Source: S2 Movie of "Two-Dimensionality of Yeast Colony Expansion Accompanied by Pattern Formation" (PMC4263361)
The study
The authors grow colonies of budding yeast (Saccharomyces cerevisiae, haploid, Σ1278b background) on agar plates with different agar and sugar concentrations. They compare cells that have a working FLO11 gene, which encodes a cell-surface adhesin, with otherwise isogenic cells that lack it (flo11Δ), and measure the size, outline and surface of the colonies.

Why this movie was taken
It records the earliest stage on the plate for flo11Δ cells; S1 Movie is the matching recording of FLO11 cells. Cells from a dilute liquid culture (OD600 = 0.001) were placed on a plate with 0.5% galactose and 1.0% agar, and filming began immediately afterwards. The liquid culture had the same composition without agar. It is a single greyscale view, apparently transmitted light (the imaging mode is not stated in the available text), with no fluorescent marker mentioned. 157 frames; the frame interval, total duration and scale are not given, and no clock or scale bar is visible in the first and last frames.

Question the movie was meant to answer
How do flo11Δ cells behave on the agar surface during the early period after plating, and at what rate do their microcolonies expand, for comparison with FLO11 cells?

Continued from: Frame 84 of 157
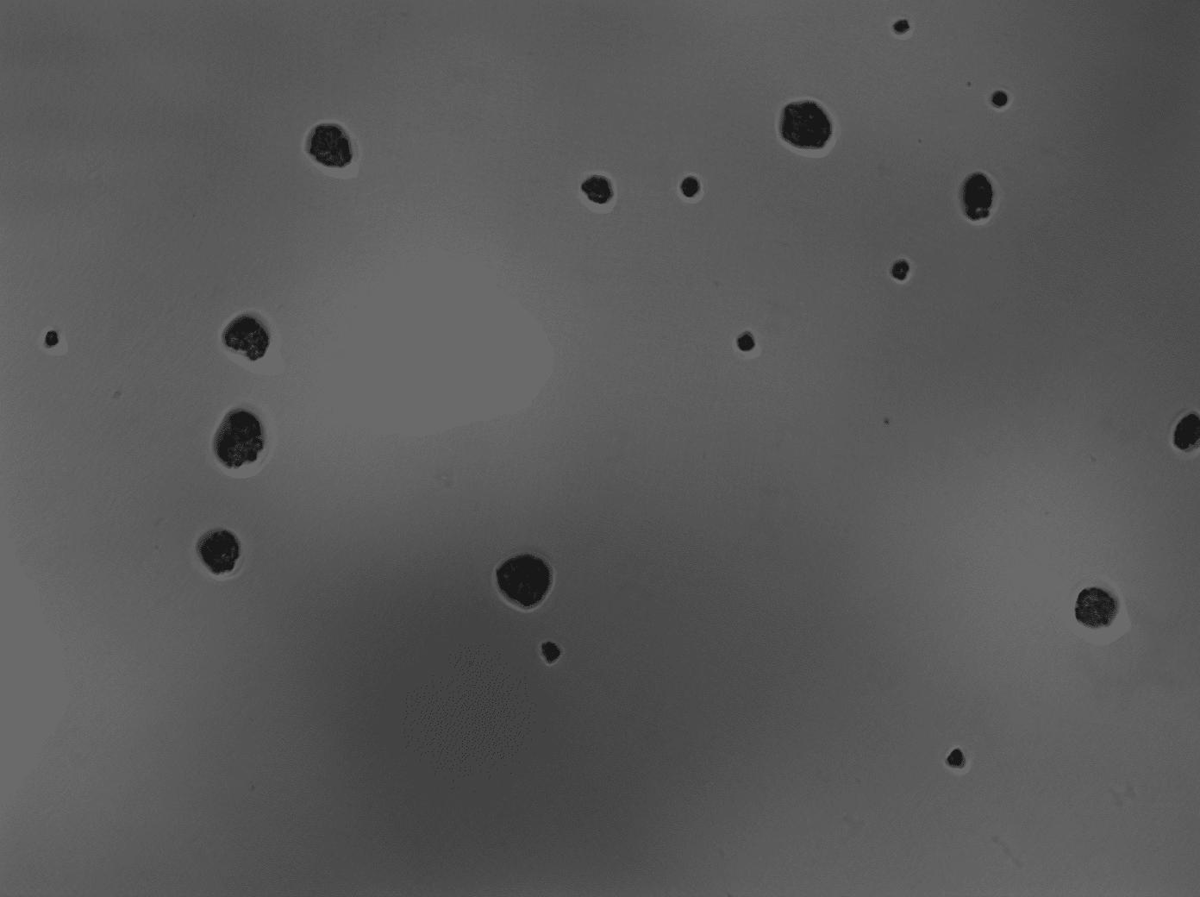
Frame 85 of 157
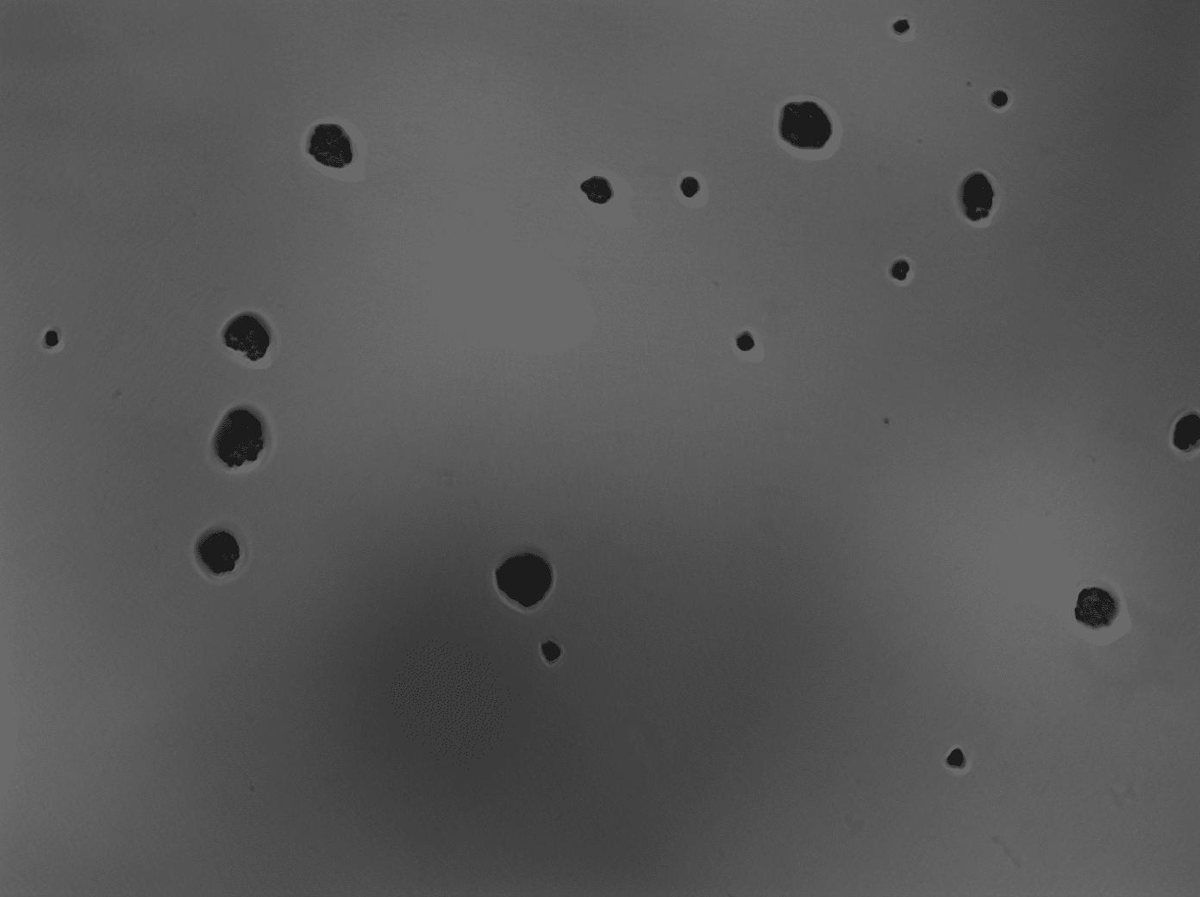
The flo11Δ microcolonies show no measurable change over this single frame, and at their recent pace none would be expected. A footprint that doubles in about 18 frames gains only about 4% per frame, or 2% in width, which is less than one cell diameter even for the largest groups. Every colony keeps its place, outline and notches, and no cells leave, so this stillness doesn't mean division has paused. The slightly more solid interiors of several groups are too sudden to be new cells filling gaps.

The pale margins do change abruptly, spreading on one side of the upper-centre group while the colony itself stays the same. They take on the same flat tone as a shifting patch of empty agar, so this is probably image compression. That weakens my earlier suggestion that the broader margins show a growing water meniscus; a real meniscus may still be there, but these margins cannot be used to measure it or colony height.

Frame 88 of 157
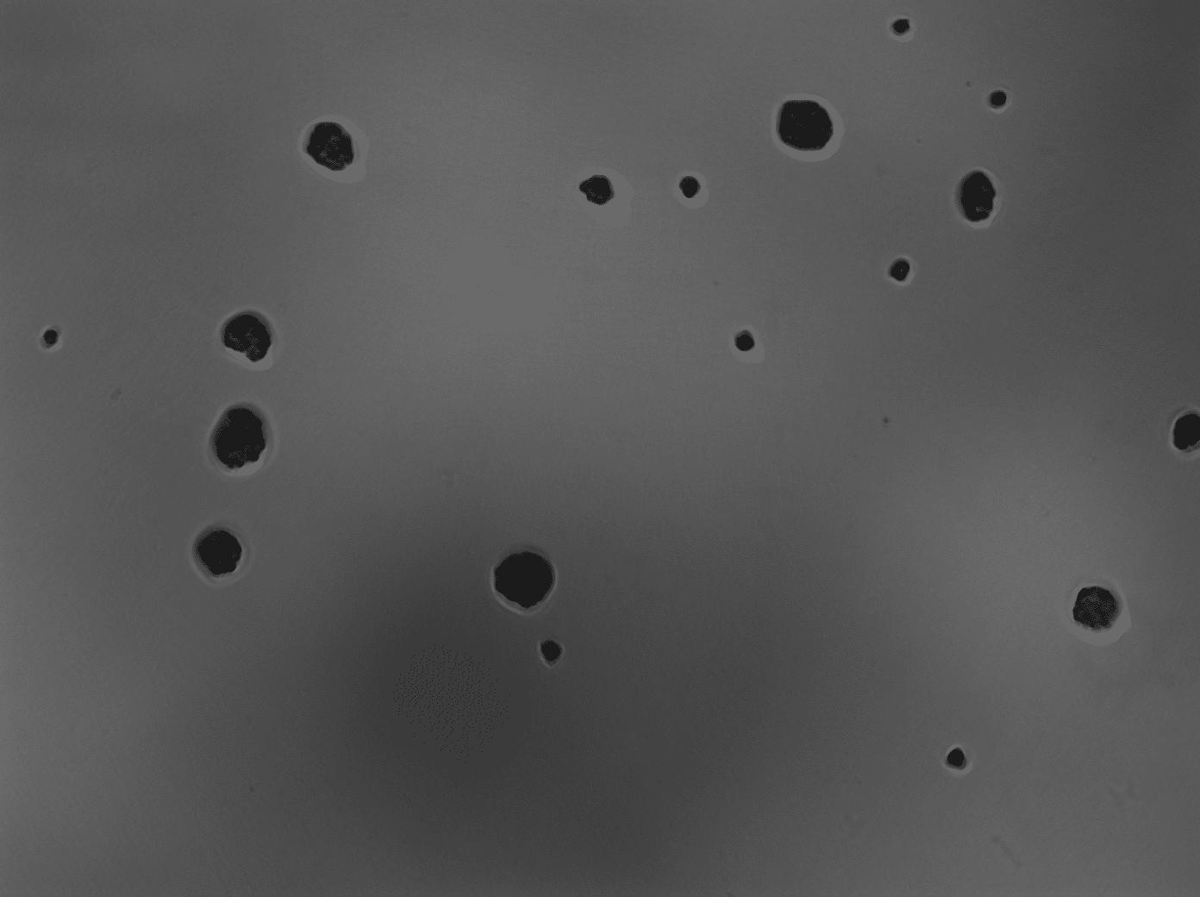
The flo11Δ microcolonies keep expanding by division, and three frames are just enough for the gain to show. The two largest, in the upper and lower centre, widen by very roughly 5–10%, and the upper-left and lower-right ones by a similar small amount. A footprint doubling every 18 frames or so predicts about 6%, so the pace fits earlier growth, though each edge advances by less than about one cell diameter and the error is large. The gain appears on opposite sides, as expected if daughters push neighbours outward all round.

The lower-centre colony becomes slightly rounder, and the small group below the elongated upper-right one partly fills a notch in its side. Local budding with capillary pull could do both, although contrast may exaggerate the filling. The upper-left member of the left-hand row keeps its deep notch, so cells there are not flowing freely to smooth the outline. No cells visibly detach.

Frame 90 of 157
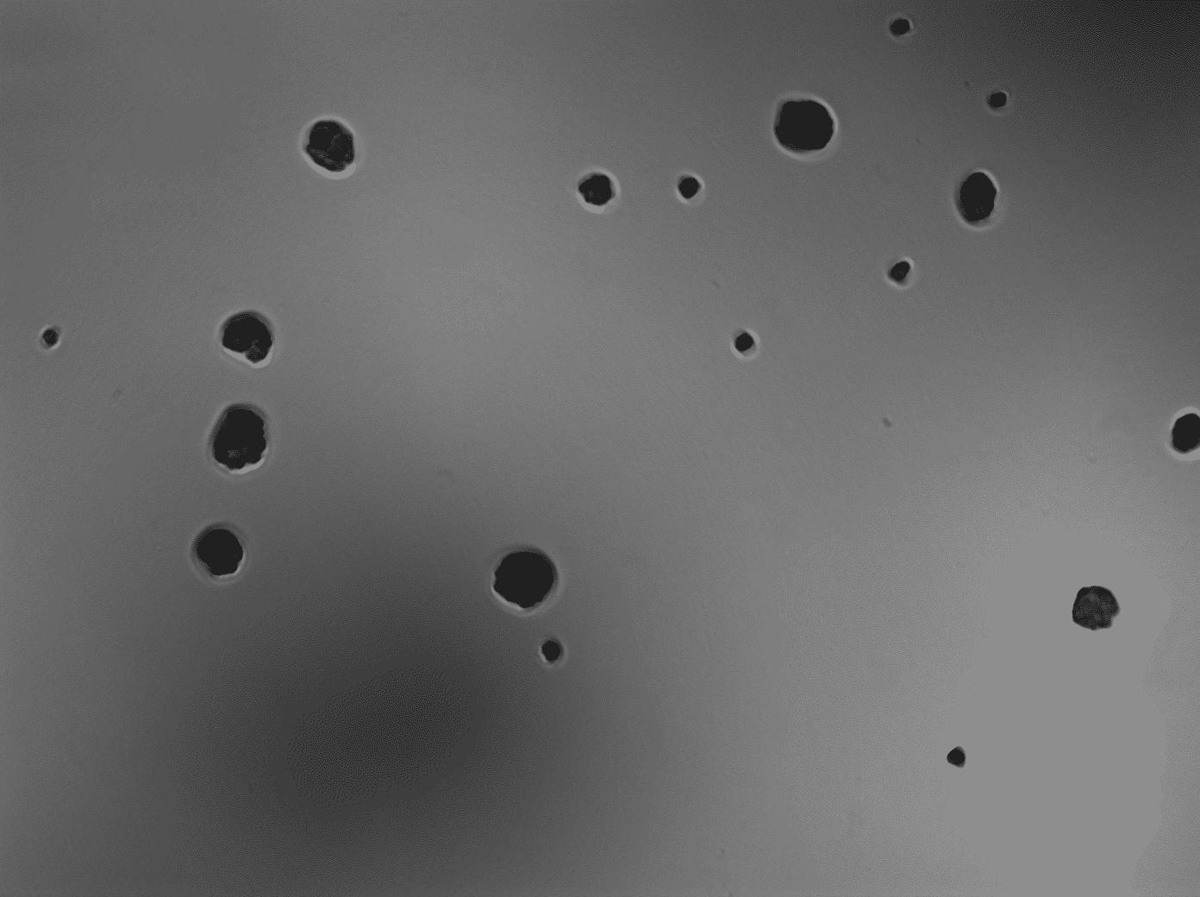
The flo11Δ microcolonies are probably still dividing at their earlier pace, although two frames are few for a rate. Doubling every 18 frames or so would widen each colony by about 4%, close to one cell diameter in the largest. The large and mid-sized colonies widen by roughly 3–6%, the lower-right one near the low end. The field brightens abruptly in the last frame, which can shift an apparent edge by as much, so the differences between colonies are not evidence that any group has slowed.

The colonies keep their spacing, and no cells visibly leave, so cohesion without Flo11 still holds. The upper-left member of the left-hand row retains its notch, probably because friction with the agar and contact between cells keep cells from rearranging quickly. The pale margin vanishes around the lower-right colony but becomes narrow and crisp around others, with no matching colony change. That further weakens margin width as a measure of a meniscus.

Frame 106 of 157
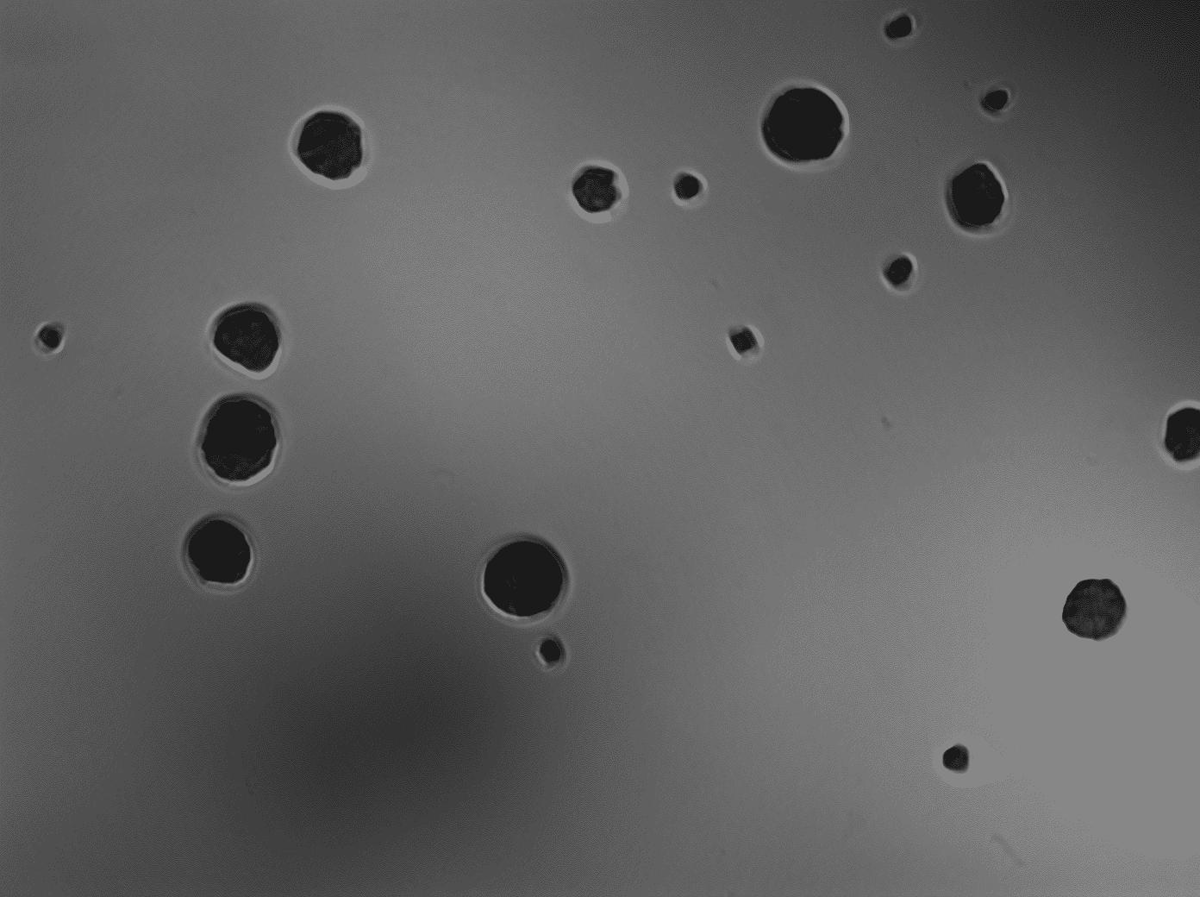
The flo11Δ microcolonies keep expanding by division and are becoming rounder. Most large and mid-sized groups widen about 1.35–1.4-fold in 16 frames, so their footprints grow about 1.85–2-fold. Doubling every 18 frames predicts about 1.85-fold, so the pace holds, in the lower-centre colony as in the others.

Gradual smoothing is clearest in the upper-left member of the left-hand row, whose deep notch shrinks to a nearly straight flank, and along its neighbour's lower margin. The upper-right colony widens more than it lengthens, so its earlier elongation was not fixed. Cells probably bud into indentations while capillary tension pulls the edge inward; Flo11 is not needed for either.

Within the left-hand row, gaps narrow as edges advance, but the colonies have not merged and their centres stay put. Smaller groups also enlarge, and no cells visibly leave.

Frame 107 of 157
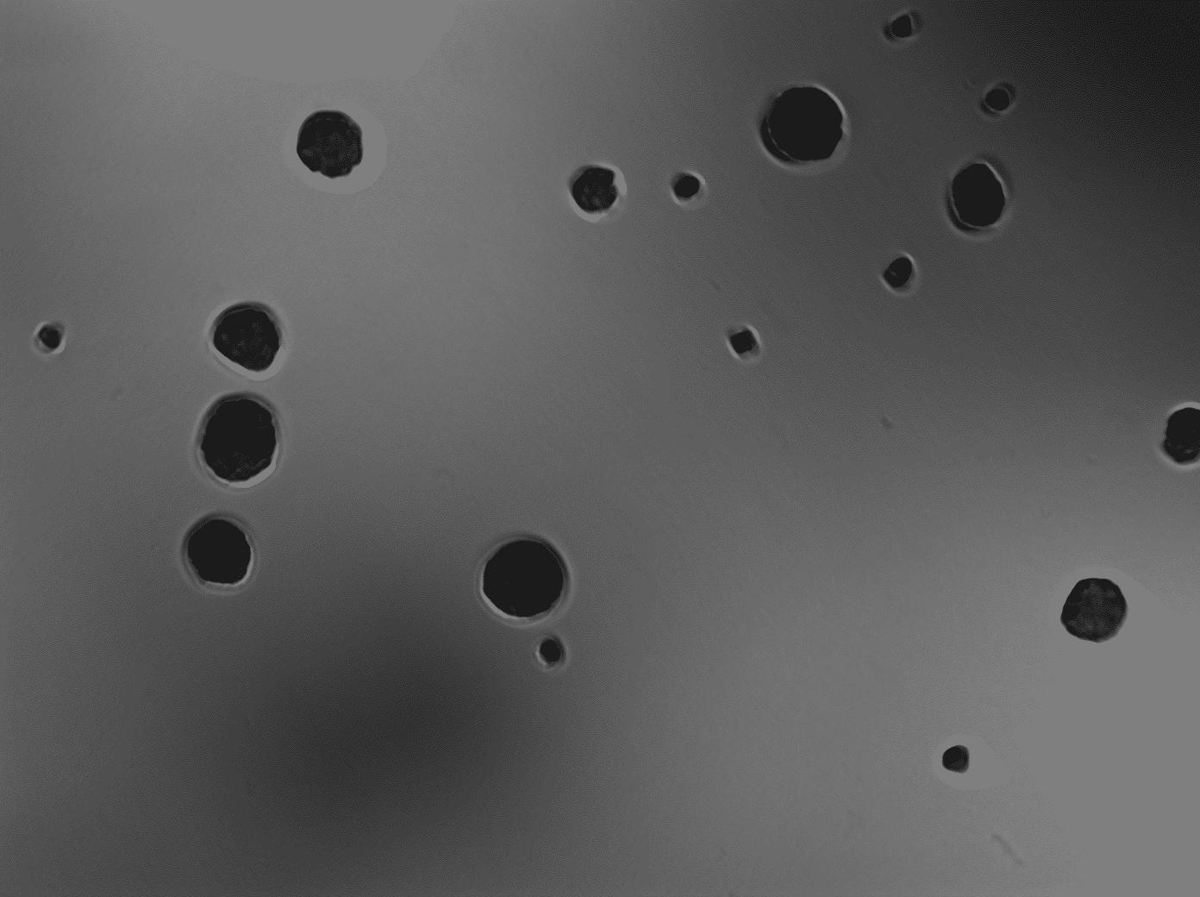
The flo11Δ microcolonies show no measurable growth over this single frame, as expected when doubling takes about 18 frames, and no cells visibly leave or move between groups.

The sudden change is probably optical, yet it says something about colony shape. As the upper-right field darkens, a bright line separates a dark crescent from the main body of the largest upper colony and the elongated one beside it, on the same lower-left flank in both. The outer edge of each dark area hardly moves, so the crescent was already there, merged with the colony. Cells cannot rearrange this fast or in the same direction in separate colonies. A sloping surface bending uneven light could produce this, either a water meniscus or the thin edge of a domed colony.

That modestly revives the meniscus idea, and it means that my earlier widths for these upper-right colonies may have included a dark rim that was not all cells.

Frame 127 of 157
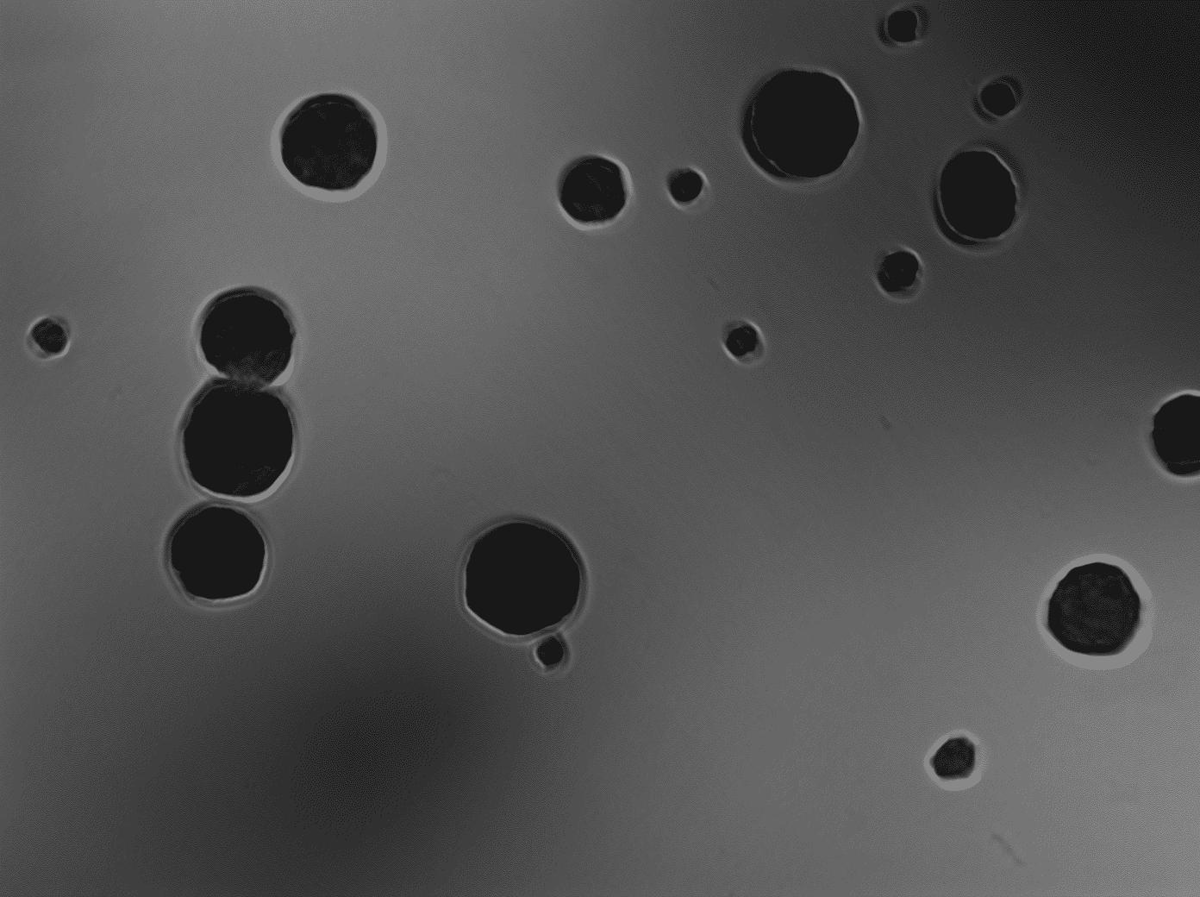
The flo11Δ microcolonies keep doubling in footprint about every 18–20 frames, and two now appear to meet. Most large and mid-sized groups widen about 1.4–1.5-fold over these 20 frames, so crowding still has no visible cost to them.

In the left-hand row, the upper and middle colonies close their gap steadily while their centres stay put, so dividing cells push the edges together rather than the colonies sliding. Near the end, the narrow gap gives way to a fuzzy bridge. Their water menisci have probably joined there, bending light differently at the contact; whether cells have mixed cannot be seen. The lowest colony nearly touches too.

Outlines keep rounding as slanted and ragged flanks fill in. The small group beside the lower-centre colony gains only about 1.4-fold in footprint. It has been slow since its first divisions, like the two small central groups, when no large colony was near, so it is probably an intrinsically slow clone. It now falls behind those two as well, which gain about 1.7-fold; local sugar depletion by its large neighbour could add to its slowness.

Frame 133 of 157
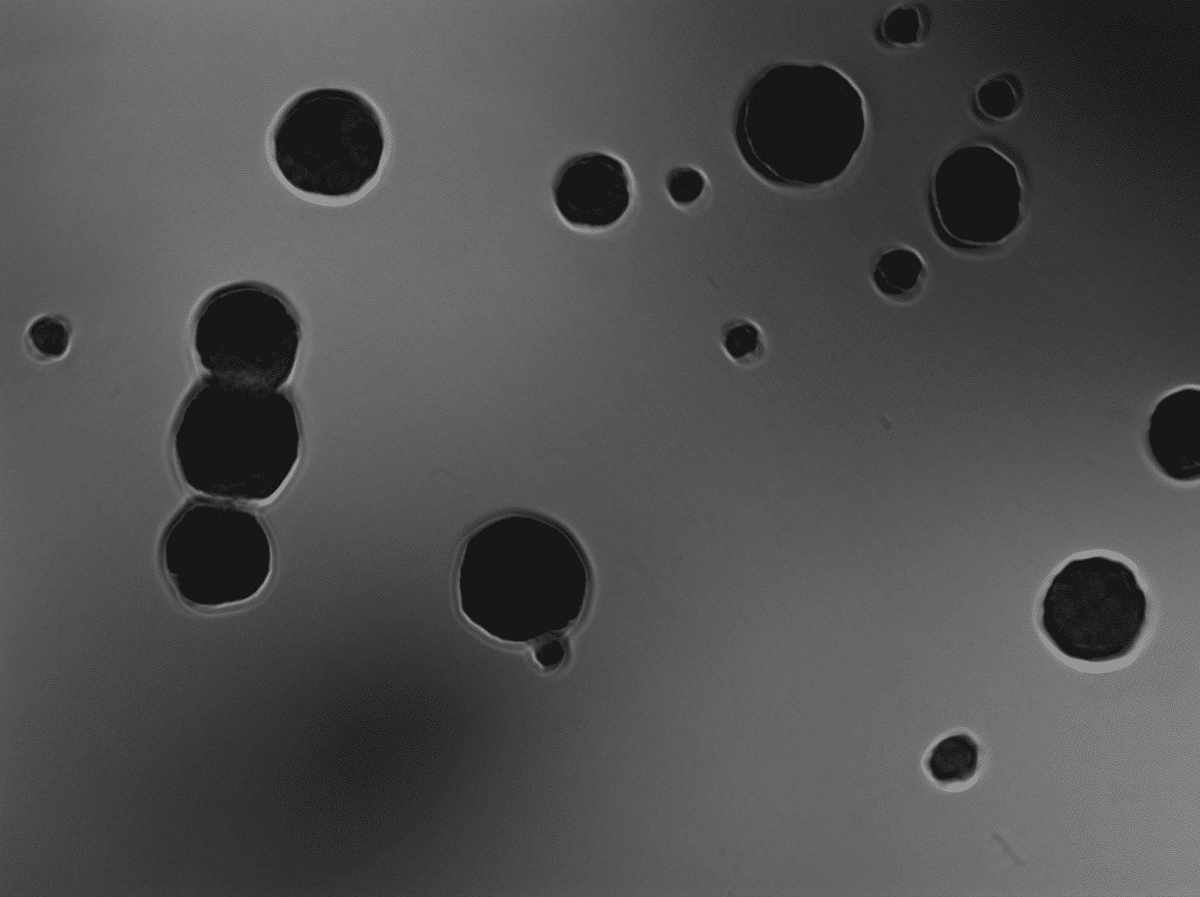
The flo11Δ microcolonies keep expanding at their earlier pace while contact reshapes growth in the left-hand row. Isolated large groups widen about 1.10–1.15-fold in six frames; doubling every 18 frames predicts 1.12.

In the row, the neck between the upper and middle colonies broadens steadily, and near the end the middle and lowest colonies also gain a fuzzy bridge. The middle colony widens along its free flanks but gains little toward its neighbours, so cells at these fronts are probably blocked, or are stacking or mixing where the dark image hides them. Two rounded edges growing into each other widen a neck quickly by geometry alone, so fast capillary fusion isn't required, though joined menisci may help. No colony visibly slides away.

The lower-centre colony now also bridges to its small neighbour, which barely grows and is not pushed aside. The distant small group at far left widens about as much as the large colonies, so small size alone does not hold a group back. Slow division, local sugar depletion or the crowding itself could each restrain the small neighbour.

